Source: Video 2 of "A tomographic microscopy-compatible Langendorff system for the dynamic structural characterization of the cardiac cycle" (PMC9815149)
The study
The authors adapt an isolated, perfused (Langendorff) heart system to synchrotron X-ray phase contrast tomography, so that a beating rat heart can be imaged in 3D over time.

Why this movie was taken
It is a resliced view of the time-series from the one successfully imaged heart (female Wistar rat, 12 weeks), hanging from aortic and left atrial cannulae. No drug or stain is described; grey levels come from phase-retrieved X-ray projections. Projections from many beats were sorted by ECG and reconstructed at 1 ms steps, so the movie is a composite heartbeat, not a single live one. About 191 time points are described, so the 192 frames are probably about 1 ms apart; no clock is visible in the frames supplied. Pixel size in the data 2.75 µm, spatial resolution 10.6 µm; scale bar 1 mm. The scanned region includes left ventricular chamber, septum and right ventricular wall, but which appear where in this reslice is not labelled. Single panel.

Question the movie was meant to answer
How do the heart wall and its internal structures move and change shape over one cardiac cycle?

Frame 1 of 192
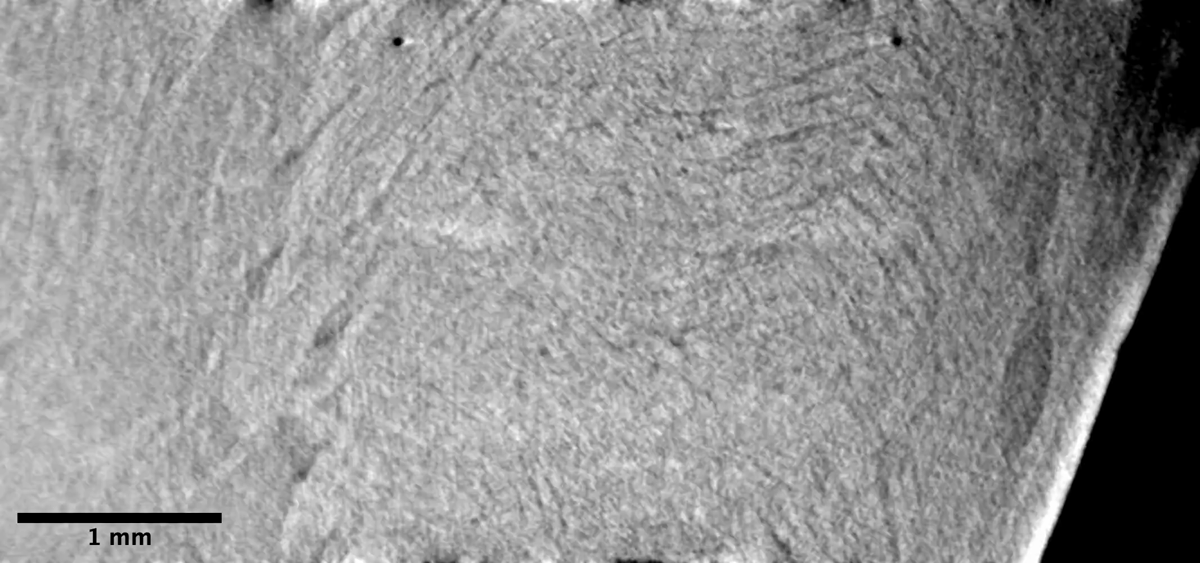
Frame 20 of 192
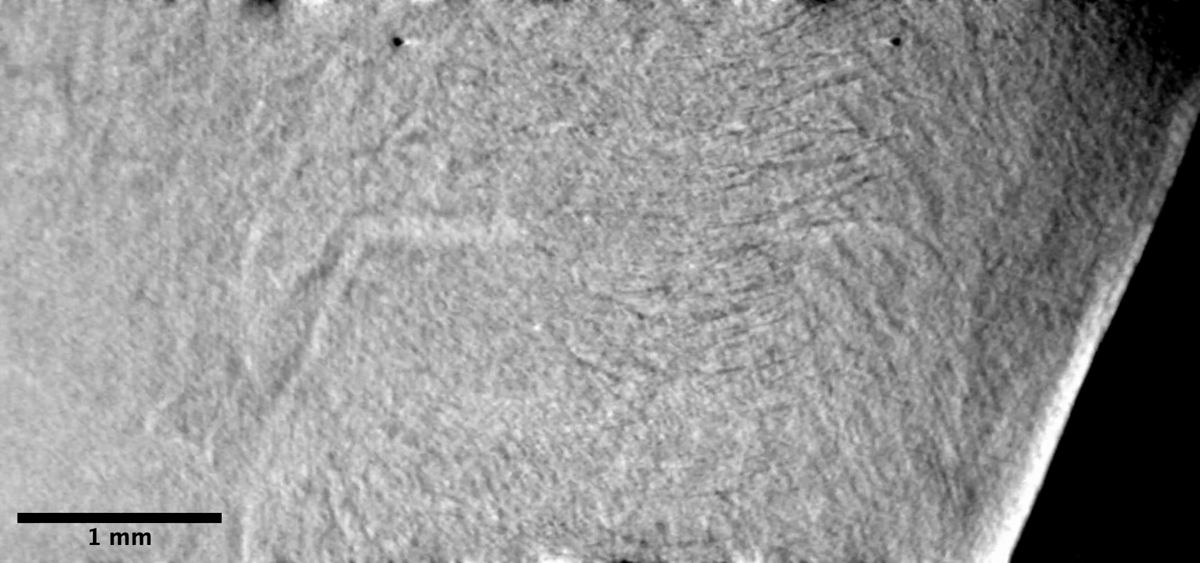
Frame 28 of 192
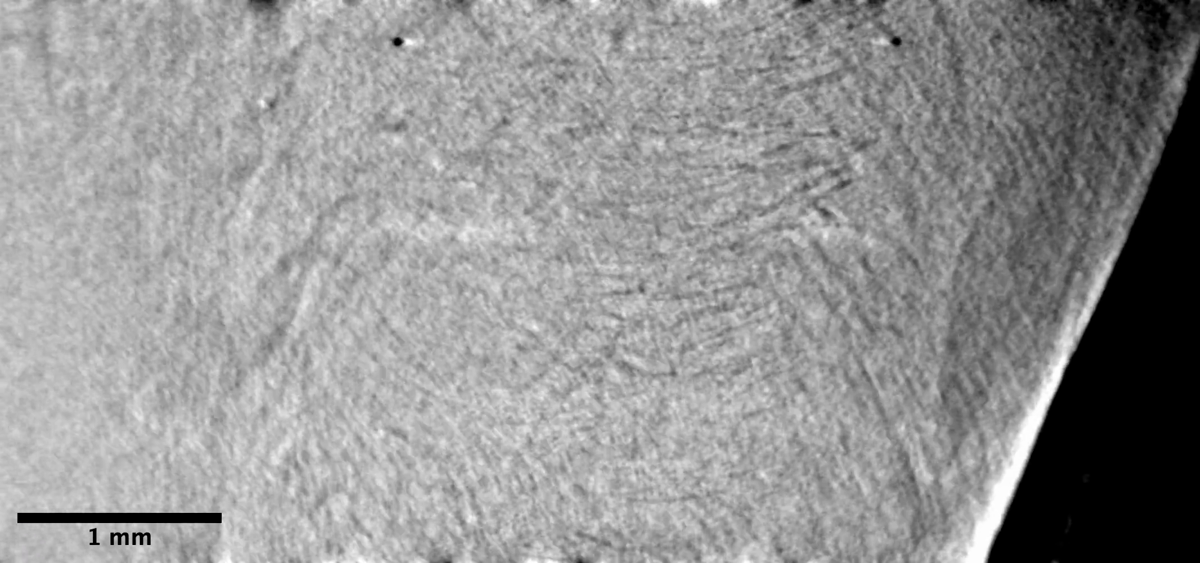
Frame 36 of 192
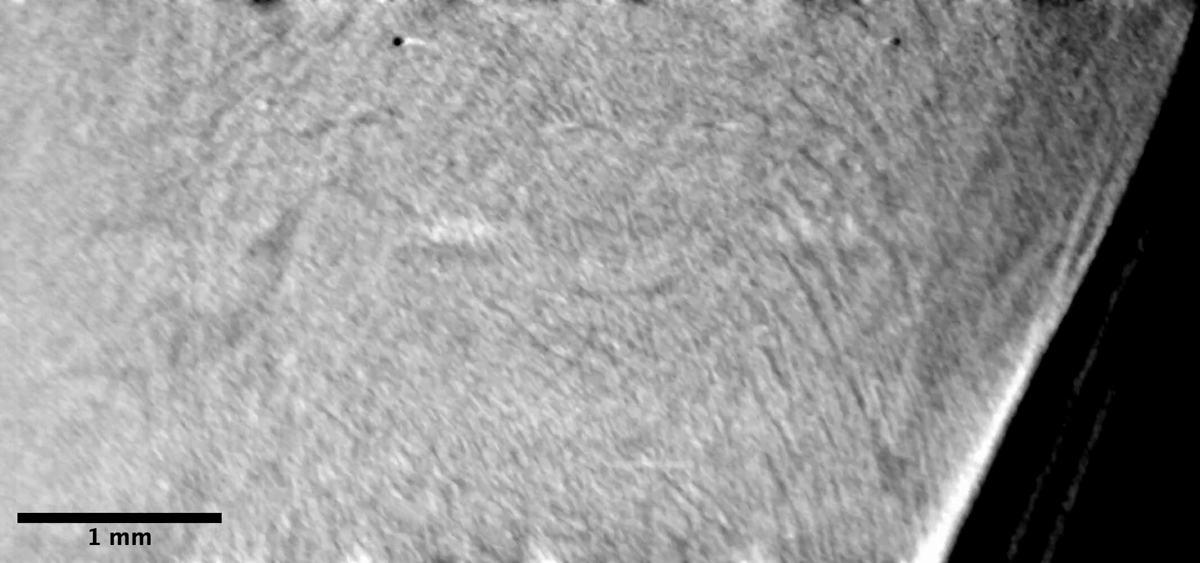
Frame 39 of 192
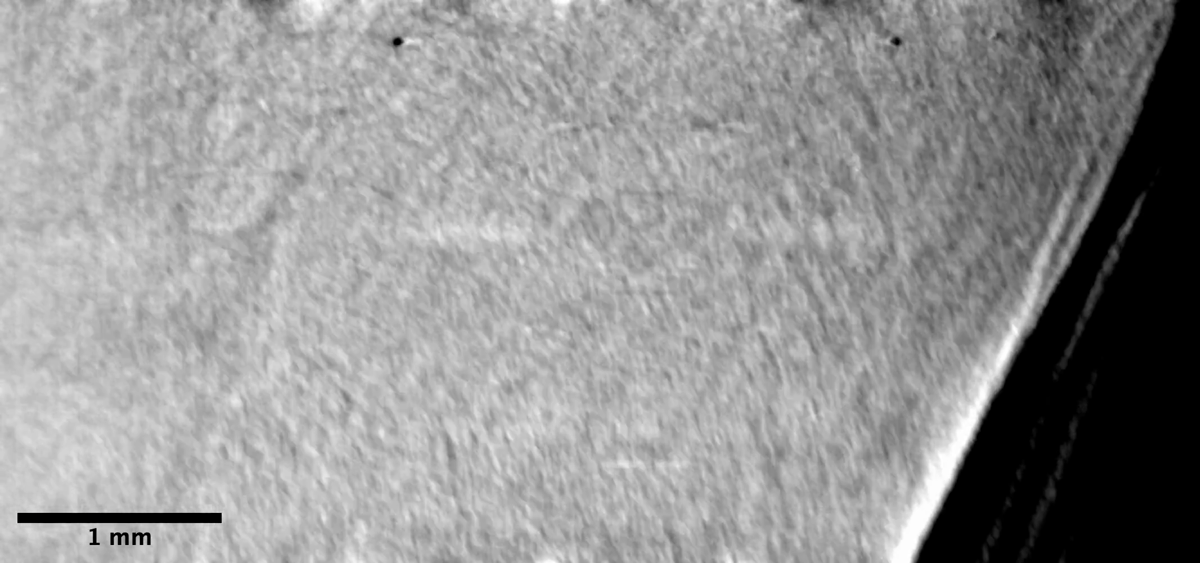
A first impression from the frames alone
Internal layers reorganise before the outer surface really moves. Seen: by frames 11-17 the scalloped deep pocket has given way to a long oblique cleft, clefts have multiplied through the middle muscle, and the narrow spindle under the surface has become a broad band. The outer surface has by then shifted only about 0.1 mm, and the picture is still sharp, so blur cannot explain the turnover. Inference: motion across or along the plane (early twist, shear, or inner trabeculae shortening first) leads the in-plane inward stroke. Established: mammalian ventricles can show a short early twist before ejection, and activation usually spreads from the inner surface outward. The order inside-then-outside, within about 15 ms of the ECG peak, is not explained by the background and argues that the first mechanical event here is not inward travel. A small rigid rotation of the hanging heart about its own axis could look the same.

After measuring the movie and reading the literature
Heart wall drifts inward together before contraction mark
In one beating rat heart, all depths of the wall began drifting inward together about 30 milliseconds before the marked start of contraction, so the early change in the picture is not evidence that inner layers move inward first, although motion along the wall does differ with depth.

The movie is a composite beat of one hanging, perfused rat heart. The first reader saw the wall's interior change in frames 1-22 while the surface hardly moved, and inferred that inner layers move first. The decisive test, motion subtraction in the full 3D series, cannot be run from these reslices.

The turnover is real. Patches five frames apart correlate at 0.27-0.45 from frames 1 and 6, above the unrelated-frame floor but below frames 173-182. The surface has moved about 0.015 mm by frame 11 and 0.055 mm by frame 16.

Inside-first inward motion is not there. Inward velocity crosses zero between frames -2.1 and 0.5 at 6 of 6 depths, with no depth order, and Video 1 shows no depth order either. By frame 11 the outermost band had moved slightly more than the deepest in both movies. The surface also tilts 1.2 deg by frame 11.

One component does differ. Along the wall, the two deepest bands reverse near frames -0.4 and 1.7, and the outer three near 14-19. Subtracting the rigid rotation removes the depth order but leaves uneven timing. So motion along the plane preceding the inward stroke is partly supported, while inner layers contracting first is not shown. Video 1's inner half also turns over slightly faster at first.

The phase matters. Video 1's ECG dot reaches the contraction mark at frame 32, and the movies match best at equal frame numbers, so this interval is about 31 to 10 ms earlier. Strain grows large only around frames 33-41.

My best explanation, at 0.65, is drift and tilt near a turning point, carrying new tissue through a fixed plane, plus a small deformation. Cross-plane drift reaches 13-24 um by frame 11 and 33-56 um by frame 16, against 10.6 um resolution, and the authors report swinging. Several results limit it: a rigid fit explains only 23-49 % of flow variance; layers rotate by different angles; surface and tissue rotation disagree in most other intervals; and cross-plane drift in frames 3-9 is too slow to explain the earliest turnover. Late filling may contribute, but no pressure or volume was recorded.

Nearest in print, PMC9124904 models subendocardium-first untwisting after activation. Here Video 1 shows almost no net rotation about the vertical axis, -0.04 deg by frame 22. What remains new is only a depth-resolved description of one heart, and it does not establish an inside-first beat.

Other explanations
1. Inner layers start first mechanically: 0.08. For: raw lengthwise reversal is about 12-19 frames earlier in the 2 deep bands than in the outer 3; the contraction mark was chosen by eye on the ECG, so earlier activation is possible. Against: 0 of 6 bands show it inward; a tilt plus a changing translation predicts the lengthwise order, and it is lost after rotation is subtracted.
2. Early twist or spin about the vertical axis: 0.03. Video 1 net rotation is -0.04 deg to frame 22, -0.13 to frame 30. This is a field average at one level; static rings may bias it toward zero.
3. Late filling deforming the wall as the main cause: 0.18. For: across-wall exx sums to -1.0 % by frame 22 in Video 2 and Video 1 strain is 0.5-1.4 %. Untested: no pressure, volume or valve record.
4. Noise or reconstruction artefact as the whole cause: 0.06. Against: lag-1 correlation about 0.8; Video 1 predicts 53-57 um along the line at frame 11 and 185-205 at 22, against 38 and 164 measured in Video 2 (same order, not exact). Synthetic 0.10 deg rotation returned 0.097-0.104, but 0.078 in the deepest band, which could slightly understate deep rotation.

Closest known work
PMC9815149 (opened): same data; contraction plus swinging described qualitatively, no layer timing. PMC9124904 (opened, passages): model with brief untwisting in isovolumic contraction, linked to subendocardium contracting first; same predicted order, but after activation and about the long axis. PMC5971307 (opened, passages): model in which electromechanical delay offsets conduction so layers contract together; a different phase. PMC3461493 (opened, passages): torsion review, initial rotation of the whole ventricle. What is left as new: only a depth-resolved description of this heart's motion before the contraction mark, mechanism untested. My searches found no such tracking, which is weak evidence since search covers titles and abstracts.

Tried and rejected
Affine tracking that returned nothing, replaced by FFT patch tracking; OpenCV absent. Early edge finder failed on some rows; line fits used. Out-of-plane tilt as cause of turnover: no consistent row gradient. One common rotation angle for all layers: rejected. Purely rigid in-plane motion: rejected. 'No component differs in timing with depth': rejected for lengthwise motion. 'Deep turnover never higher': not upheld in Video 1.

